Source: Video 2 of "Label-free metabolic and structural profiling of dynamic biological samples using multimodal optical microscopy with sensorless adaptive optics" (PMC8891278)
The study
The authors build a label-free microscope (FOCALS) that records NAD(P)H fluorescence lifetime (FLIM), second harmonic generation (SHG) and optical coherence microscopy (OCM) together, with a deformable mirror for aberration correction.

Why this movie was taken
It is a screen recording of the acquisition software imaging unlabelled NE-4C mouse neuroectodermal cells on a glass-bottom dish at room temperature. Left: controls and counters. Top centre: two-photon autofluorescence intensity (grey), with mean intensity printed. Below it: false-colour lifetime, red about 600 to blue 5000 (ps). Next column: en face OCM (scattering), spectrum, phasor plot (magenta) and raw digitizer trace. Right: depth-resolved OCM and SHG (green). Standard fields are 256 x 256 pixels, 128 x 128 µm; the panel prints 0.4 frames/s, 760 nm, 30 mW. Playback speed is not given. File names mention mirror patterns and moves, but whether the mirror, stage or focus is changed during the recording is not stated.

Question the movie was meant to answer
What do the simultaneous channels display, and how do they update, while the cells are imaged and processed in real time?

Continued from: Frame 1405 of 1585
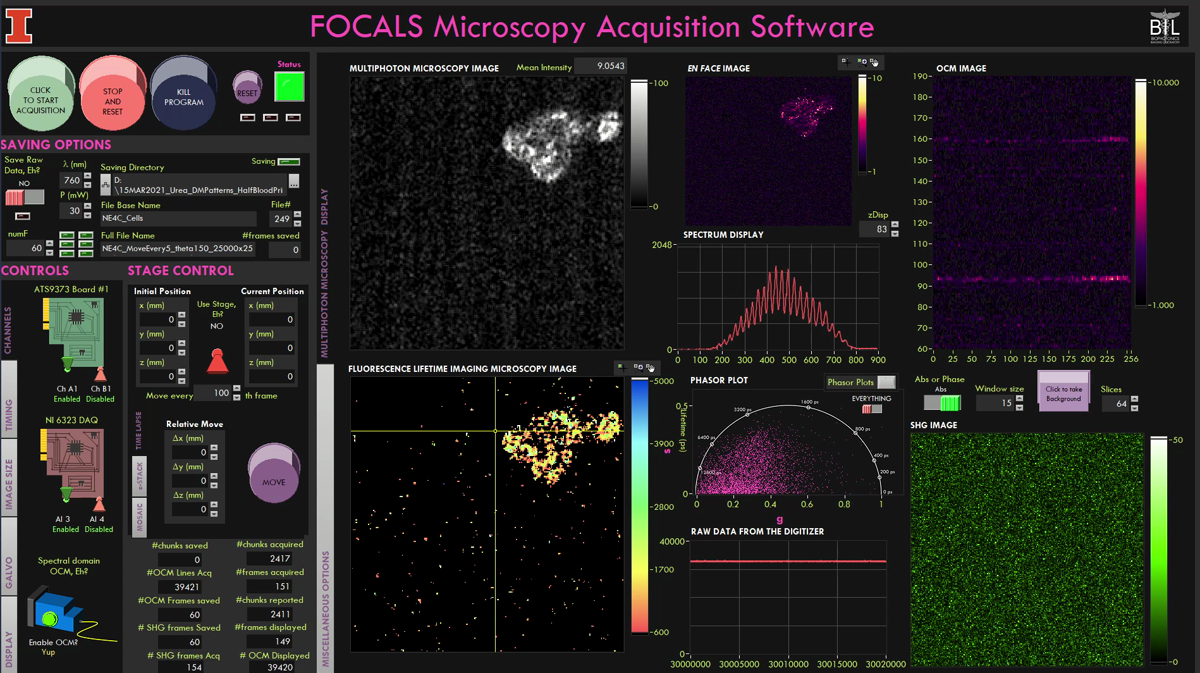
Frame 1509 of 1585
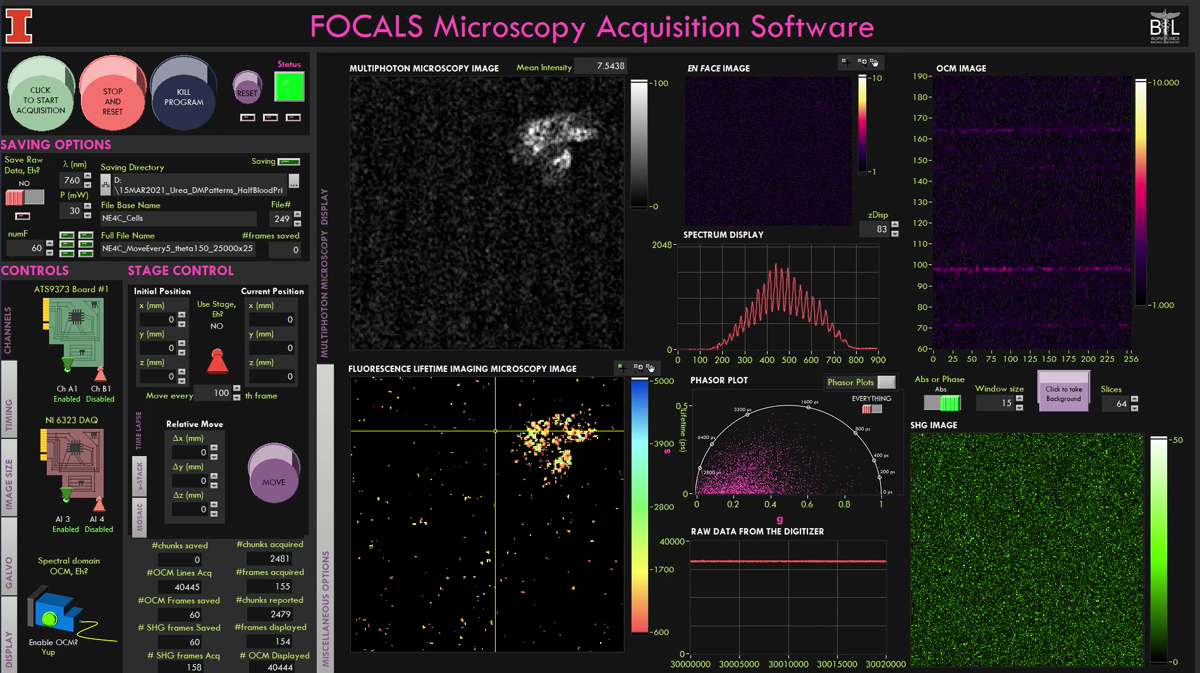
The NE-4C colony is probably being sectioned through its upper caps, so its shrinking outline again traces cell height rather than retraction. NAD(P)H-rich rims first look fuller (mean about 10.9). The left flank then thins over the next updates. In one later update the neck and smaller edge body vanish, leaving an arched profile and a separate small, bright body below it. This confirms that the larger mass stands taller, and its split into two profiles supports more than one cell, each perhaps ending in its own dome.

En face OCM loses organelle and membrane scatter in the same order, but ahead of autofluorescence, and ends without cell-shaped signal. The depth-resolved OCM lines move about five pixels farther, to roughly 98 and 165, consistent with a focus shift.

Mean autofluorescence ends at 7.54 after four acquired frames (about 10 s), as less cytoplasm is sampled. Surviving lifetimes stay mixed, and the phasor cloud thins toward the origin, as in earlier signal loss, so altered NAD(P)H binding is not shown.

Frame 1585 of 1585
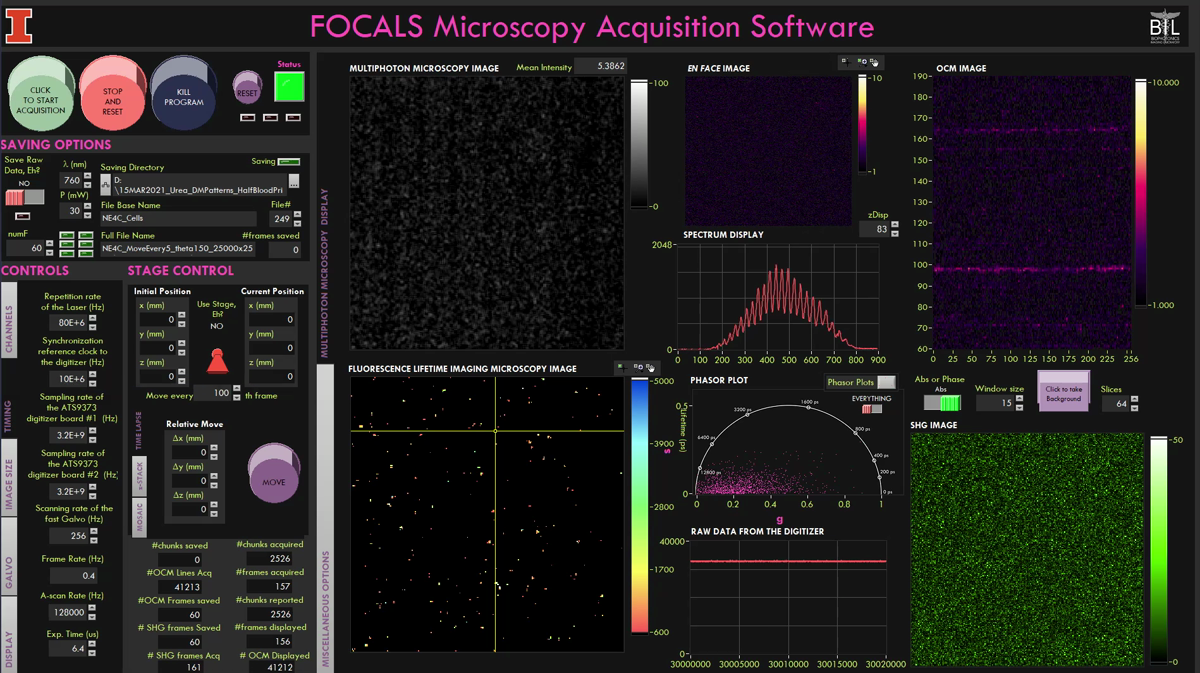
The last NE-4C cell caps leave the optical section, which now probably samples the medium above the colony. The arched profile and separate small body first fade to sparse patches, then to a hazy remnant, and the final autofluorescence update shows no cell outline. En face OCM had already lost cell scatter, and the depth-resolved OCM lines now hold near 98 and 164, so autofluorescence is probably catching up with the earlier focus shift. Detachment or death is less likely, because cells lost this way before returned after refocusing, but the movie ends without that test here.

Mean intensity falls from 7.54 to about 6.6, rises to about 7.9 with haze, then ends at 5.39. A field without visible cells thus still reads above five, so earlier means included substantial background.

The phasor cloud collapses toward the origin, where light unsynchronised with the laser pulses would fall. This strengthens the view that its earlier thinning reflected lost cell signal. It says nothing about NAD(P)H binding, and SHG still shows no cell-shaped signal.

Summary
NE-4C cells supply their own contrast. NAD(P)H lights granular cytoplasm, probably rich in mitochondria, around dim centres that are probably nuclei. Membranes and organelles scatter light for OCM. Lifetime reflects the mix of free and enzyme-bound NAD(P)H.

Times are nominal, from the acquisition counter (60 frames, about 150 s at the printed 0.4 frames/s). From 0 to roughly 30 s, the section probably rose through a cluster and a lone cell: outlines shrank to domes and mean intensity fell from 18.9 to about 9.2. By about 42 s, refocusing had brought the same cells back (20.0), so they had not retracted or lost their NAD(P)H. A second, smaller rise followed. From about 54 to 116 s, six probable lateral shifts, the first a double step, carried cells through the view in lockstep. From then to 150 s, the section probably rose out of a last colony, leaving no visible cells (5.4). Adequately lit cells kept mixed lifetimes. No crawling, division or clear metabolic shift was seen.

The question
The movie answers this partly: what each channel displays is clear, but what drives the changes is not. Autofluorescence maps NAD(P)H-rich cytoplasm, lifetime and phasor report its mixed decay, en face OCM shows cell scatter, and depth-resolved OCM tracks probable glass surfaces. SHG stays without cell-shaped signal, even when averaged over many frames.

En face OCM shows each lateral shift first. Autofluorescence and lifetime follow together about two to three acquired frames later (4–7 s), sometimes through a composite field (589–645, 697–777, 877–953, 1085–1141). The phasor cloud collapses when cell signal is lost (1585). Glass reflection can hide scatter (433). All seven steps have the same size and direction, about 49 µm across and 11 µm along the field. That suggests stage or sample stepping: untreated NE-4C cells covered only about 66 µm net in 24 h elsewhere (PMC4233645). The displayed stage and depth settings never change, however, so whether focus, stage or mirror was used is not shown, and no aberration-correction benefit can be judged.

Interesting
1. Clustered cells had partly separate bases, joined at mid-height and ended in separate domes (frames 277, 433, 589). This could mean contacts form above the glass, or that cells round up at room temperature. Confidence is moderate, because depth is inferred. Calibrated z-stacks at 37 °C with membrane and N-cadherin labels would test it.

2. Some small bodies scattered strongly but had dim NAD(P)H, and the pairing travelled with them (777, 877, 1033). They could be condensed, dying cells or debris. The pairing is fairly certain; its meaning is not. Annexin V, propidium iodide and a caspase-3 reporter, imaged alongside, would distinguish these.

3. Cell shapes were mixed: small rounded cells formed a chain (645, 777), and one elongated cell tapered into a thin scattering process of roughly 20 µm (777, 877), although uninduced NE-4C cultures are described as uniformly epithelial-like (PMC2556672). The chain could be recent daughters or loosely attached cells, and the elongated cell a migrating or early differentiating one. The shapes are clear, but confidence in any origin is low. Longer time-lapse with a nuclear marker, EdU and phospho-histone H3 would test division, and nestin and βIII-tubulin staining would test differentiation.

